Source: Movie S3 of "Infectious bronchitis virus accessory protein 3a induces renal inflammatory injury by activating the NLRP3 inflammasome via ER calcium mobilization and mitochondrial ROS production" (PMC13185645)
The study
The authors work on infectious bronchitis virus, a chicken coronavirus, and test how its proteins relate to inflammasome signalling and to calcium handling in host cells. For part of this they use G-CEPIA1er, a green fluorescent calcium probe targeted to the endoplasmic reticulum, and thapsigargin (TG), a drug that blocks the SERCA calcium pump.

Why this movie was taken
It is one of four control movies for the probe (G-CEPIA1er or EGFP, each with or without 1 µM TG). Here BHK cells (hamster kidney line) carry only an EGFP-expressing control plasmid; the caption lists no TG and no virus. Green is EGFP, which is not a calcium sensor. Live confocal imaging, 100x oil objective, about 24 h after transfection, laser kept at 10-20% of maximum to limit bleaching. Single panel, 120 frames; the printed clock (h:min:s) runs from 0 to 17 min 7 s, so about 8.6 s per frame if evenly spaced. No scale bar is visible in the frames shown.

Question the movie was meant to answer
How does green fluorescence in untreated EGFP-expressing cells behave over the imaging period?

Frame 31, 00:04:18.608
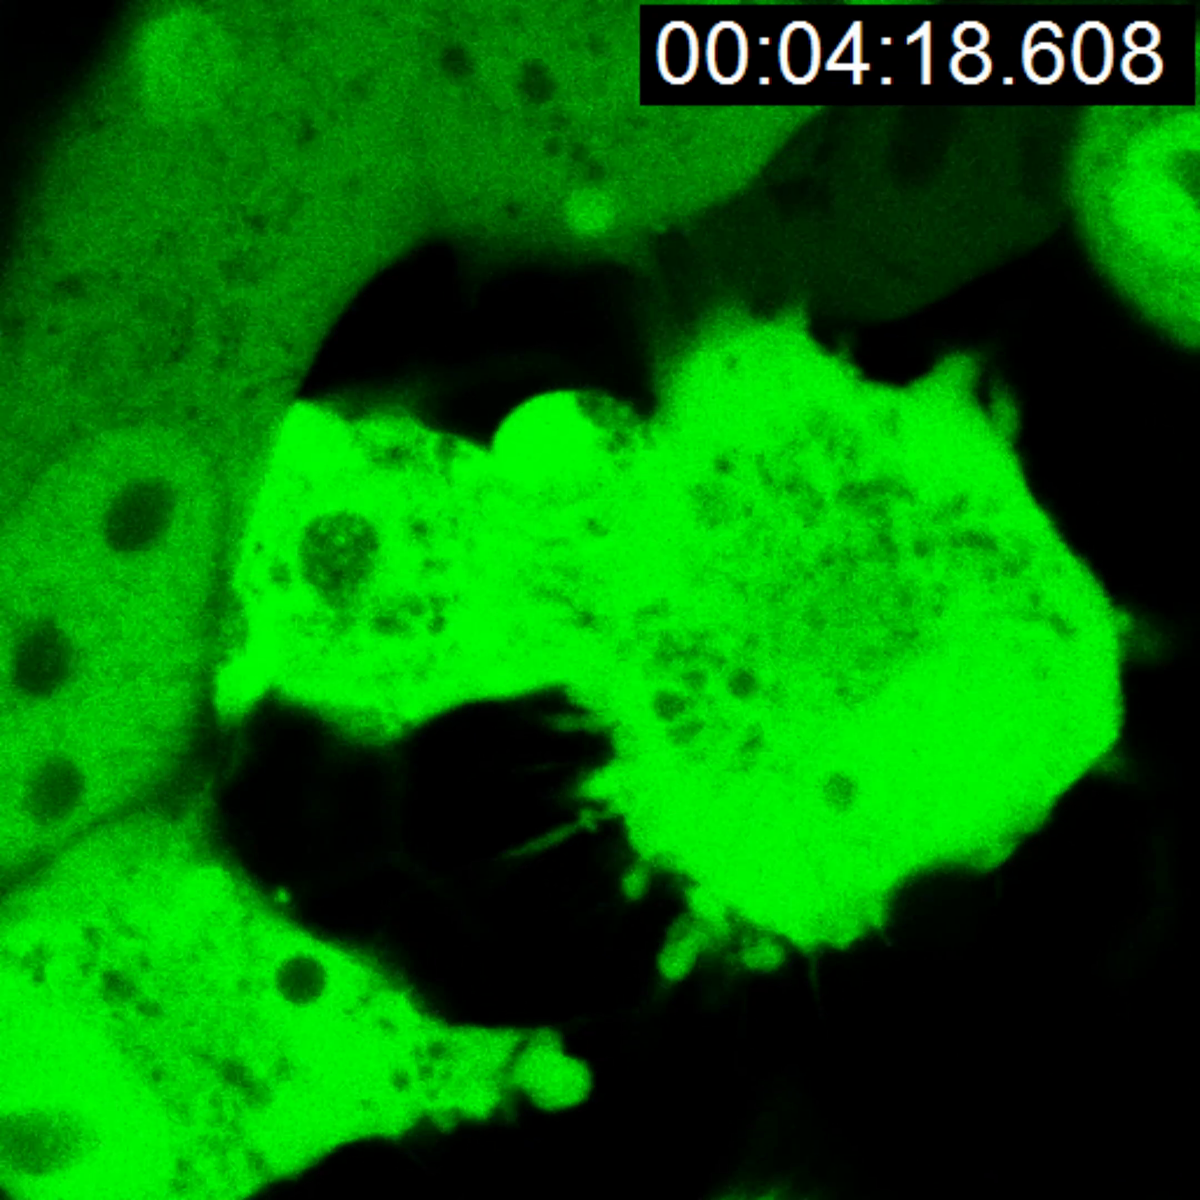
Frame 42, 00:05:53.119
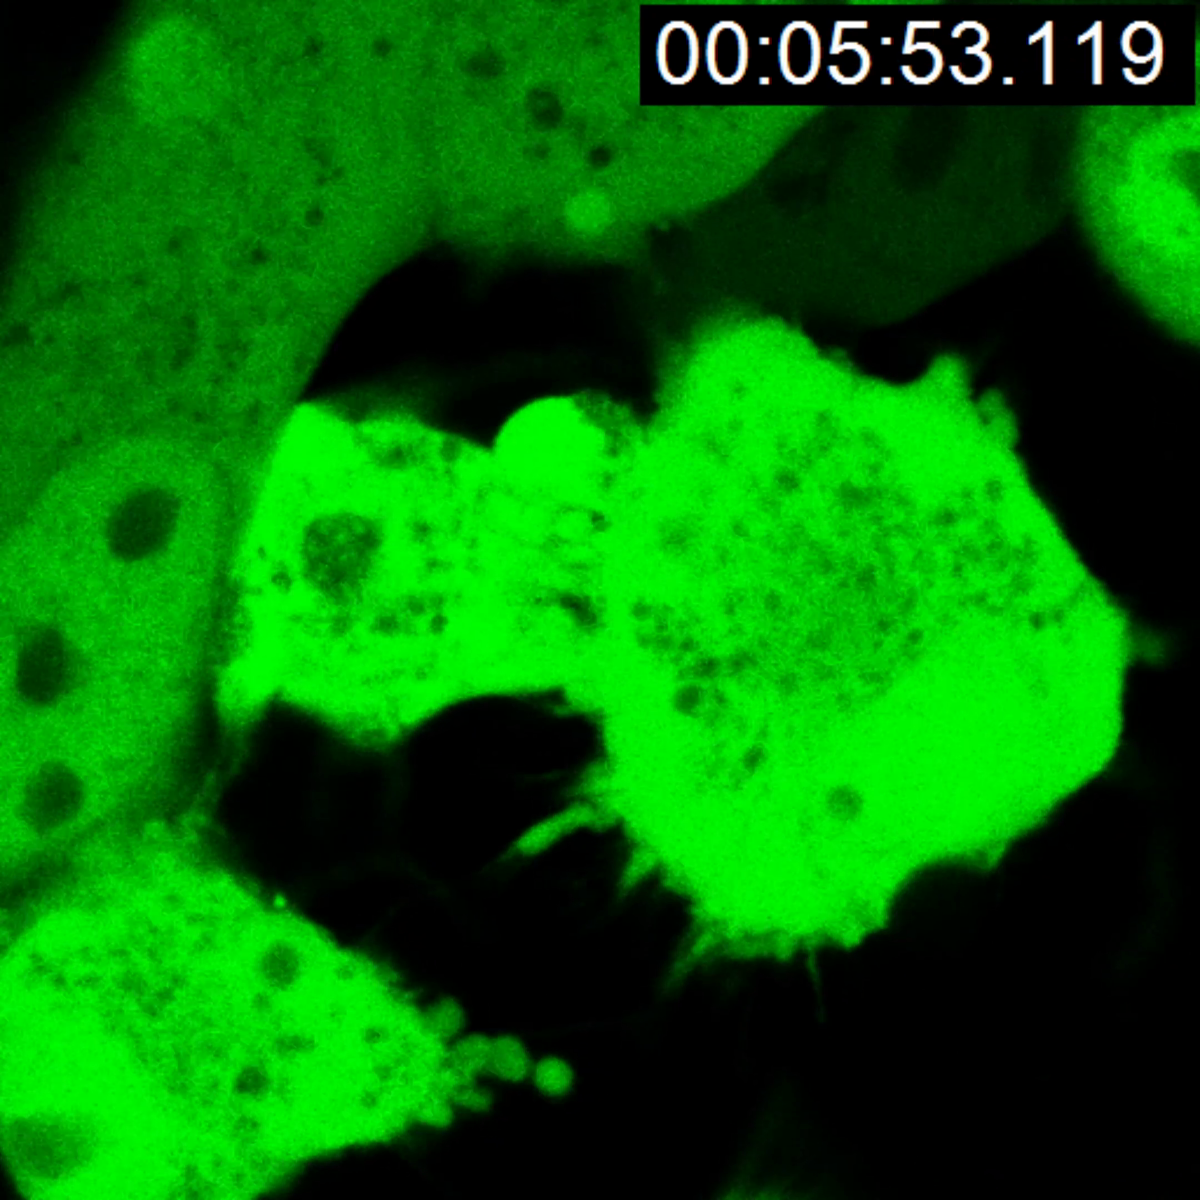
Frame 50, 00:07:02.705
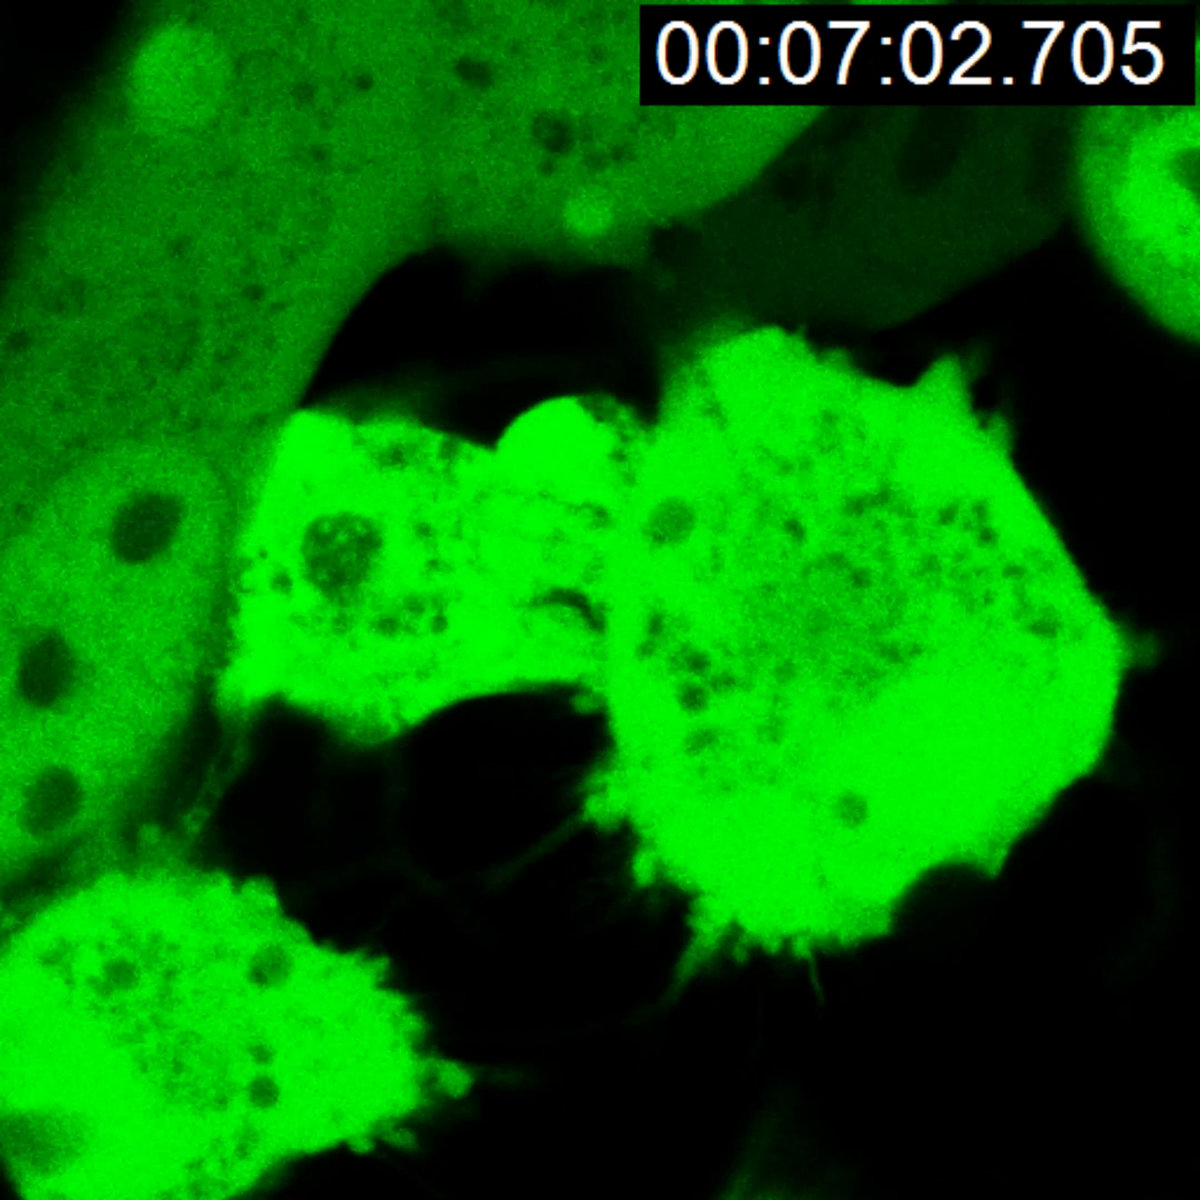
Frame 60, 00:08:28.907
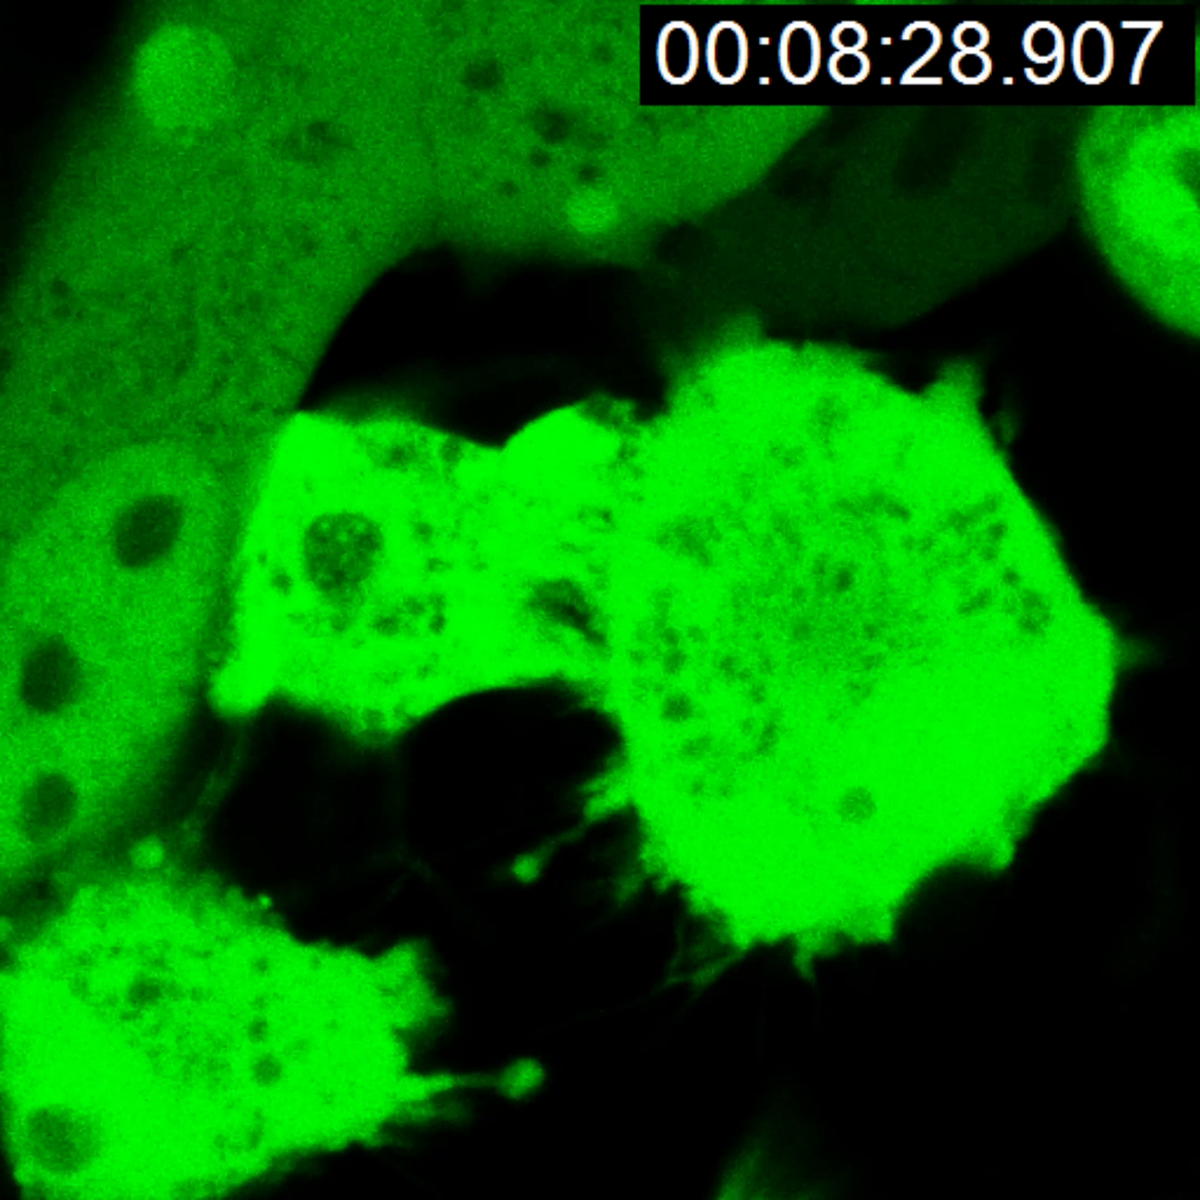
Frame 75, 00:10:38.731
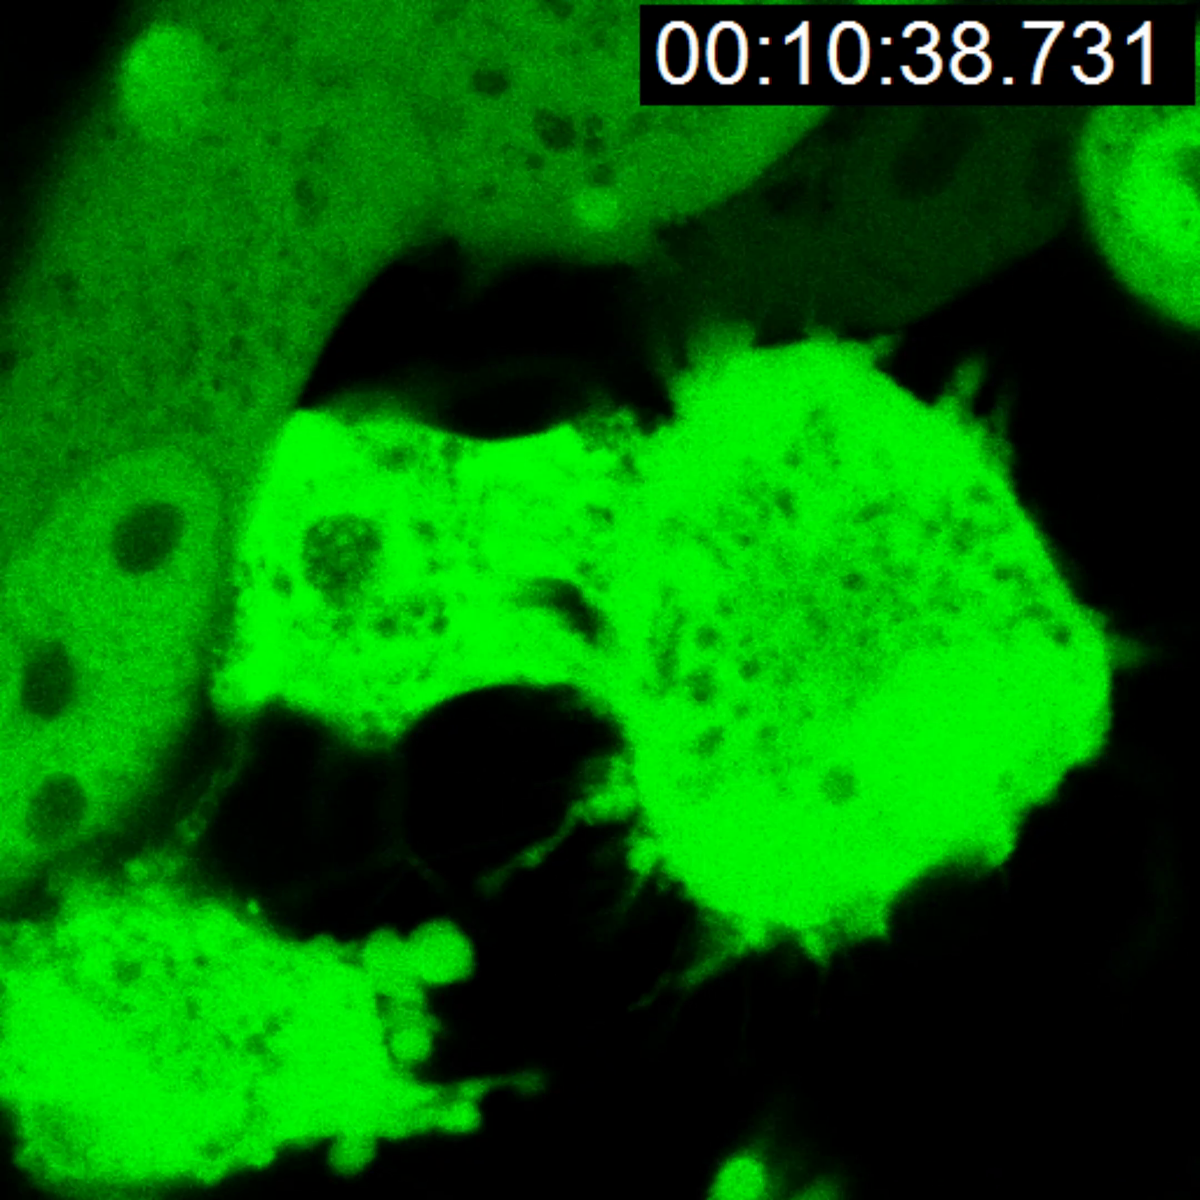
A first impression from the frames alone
One bright cell goes from ruffling to retraction, then blebbing and beading, while equally bright neighbours stay spread. Seen: the tip ruffles until about 4:18, then retracts with small buds. From about 10:20 it makes round knobs, then blunt lobes, and by 17:07 linked spheres on narrow necks. EGFP is retained throughout. The largest and middle cells receive the same light and remain spread. Known: blebs form when contraction pushes cytosol under membrane that has come off the cortex. Inference: a cell-specific threshold was crossed, such as light or expression stress, lost adhesion or early apoptosis. A control cell doing this with no drug or virus matters, because the same shapes could be credited to TG or virus elsewhere.

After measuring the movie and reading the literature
One untreated control cell pulls back and blebs
During 17 minutes of laser imaging, one of three scored bright hamster cells making a plain green protein, with no drug or virus, drew in its tip and blebbed, and two of five did so in the drug-treated control, so these shapes alone do not show a drug or virus effect.

What set this cell off cannot be tested here. No cell was left unlit, no light dose was varied, and there is no marker for contraction or death. One test could be run, whether brighter cells bleb, and it went against a simple EGFP threshold: the three blebbing cells across both EGFP movies read 204-210, while non-blebbing cells read 184-227. The display is close to its ceiling, so true dose remains unknown.

What is seen is clear. In this undrugged control, one of three scored bright cells begins with a thin ruffling tip, draws it in, and covers that side with round buds, blunt lobes and finally spheres on thin necks. Round blebs start near 5:00, not 10:20, and a stalked or separate sphere is present by 5:53. Nor is it steady collapse: visible area falls about 15% by 9-11 min and then partly recovers. Blebs fill within one or two frames and are lost over about a minute or more, roughly the 1-2 min known for ordinary blebs. Green protein stays inside. The largest neighbour changes area by 4%. The neighbours are not inert, though: a round bulge between two of them vanishes near 8:30, and my protrusion counter also rises in the middle cell, where I see no bleb field, so that counter is not proof.

In the EGFP plus thapsigargin movie two of five scored cells bleb. Two others there shrink by about 27-30% without blebbing, so the drug or the field may add retraction. The two ER-probe movies do not show cell edges. The drug is not required for blebbing; one field each cannot say whether it makes it commoner.

The best reading is ordinary reversible blebbing in a stressed or poorly attached cell. Contraction as the drive is established knowledge, applied here. Light is the likeliest trigger, at about 0.4, because confocal scanning makes EGFP-expressing CHO cells retract. Two of three cells resisting the same scan count against it. Spontaneous blebbing and expression or dish stress remain open; early apoptosis is less likely but not excluded.

Fig. 4H prints this same cell, knobs visible from 9 min, and the paper uses it only to say that fluorescence is stable. That conclusion is unaffected. The supplement's movie timing conflicts with the printed clock.

Overall this is a real but ordinary event. It is useful as a caution: one cell of three here shows that blebs in this assay cannot by themselves be credited to drug or virus.

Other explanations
(1) Spontaneous blebbing of a migrating or retracting cell, 0.3: FOR: one free edge, partial re-expansion, 0-5% of untreated HT1080 cells bleb, more at vimentin-poor edges (PMC10778383). AGAINST: 1 of 3 here and 2 of 5 in S4 are above that range, but tiny samples, another cell line and one with TG. (2) Transfection/expression or dish stress (temperature, CO2 and medium not given in the live-imaging Methods), 0.2: FOR: 24 h post-transfection, seen in both EGFP movies. AGAINST: brightness does not sort blebbers. (3) Early apoptosis, 0.08: FOR: retraction then blebs. AGAINST: re-expansion, no fragmentation of the cell body by 17 min; not excluded without a marker, and blebbing can be reversible in stressed cells. (4) Focus, drift or display artefact, 0.02: AGAINST: blebs resolved frame by frame, flat reference proxies; the lower cell's own proxy falls 12%, which fits rounding but is the one measurement for it. TG cannot explain S3 as captioned.

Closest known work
Nearest opened: PMC4971503 (passages): CHO-K1 cells expressing paxillin-EGFP retract during slow confocal scanning even at 1% laser power and round up under high light. Same: hamster line, EGFP, confocal, retraction over tens of minutes. Differs: the search for 'bleb' returned no bleb passage; no resistant neighbour described in what I read. PMC10778383 (passages): blebbing differs between cells in one culture, 0-5% untreated, about 30% with CK-666, linked to vimentin-poor edges. Same: heterogeneity and edge bias. Differs: no light question. PMC4632591 (passages): blebs retract over 1-2 min; our timing agrees roughly. PMC10329692 (passages): blebbing is reversible in stressed neuronal cells. PMC8718804 and PMC3989058: openings in search results only. Left as new: only that this printed control contains an unremarked blebbing cell.

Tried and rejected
First segmentation took in neighbouring filopodia and a late-entering cell for the lower cell; replaced in a check. Round-protrusion counter as a bleb score across cells: rejected as non-specific. It separates S3 lower (0.8 -> 3.4) from S3 largest (1.8 -> 1.5), and S4 lower-left (0.3 -> 3.2, but falling to 0.2 in between while blebs were visible) and lower-right (0 -> 0.9) from upper-right and left-edge (about 0), but also rises in S3 middle (1.2 -> 3.4) and S4 top (0.5 -> 1.8), where I see no bleb field. Brightness threshold: not supported. S4 fixed patches lost moving cells and are not used. Searches found no closer match.

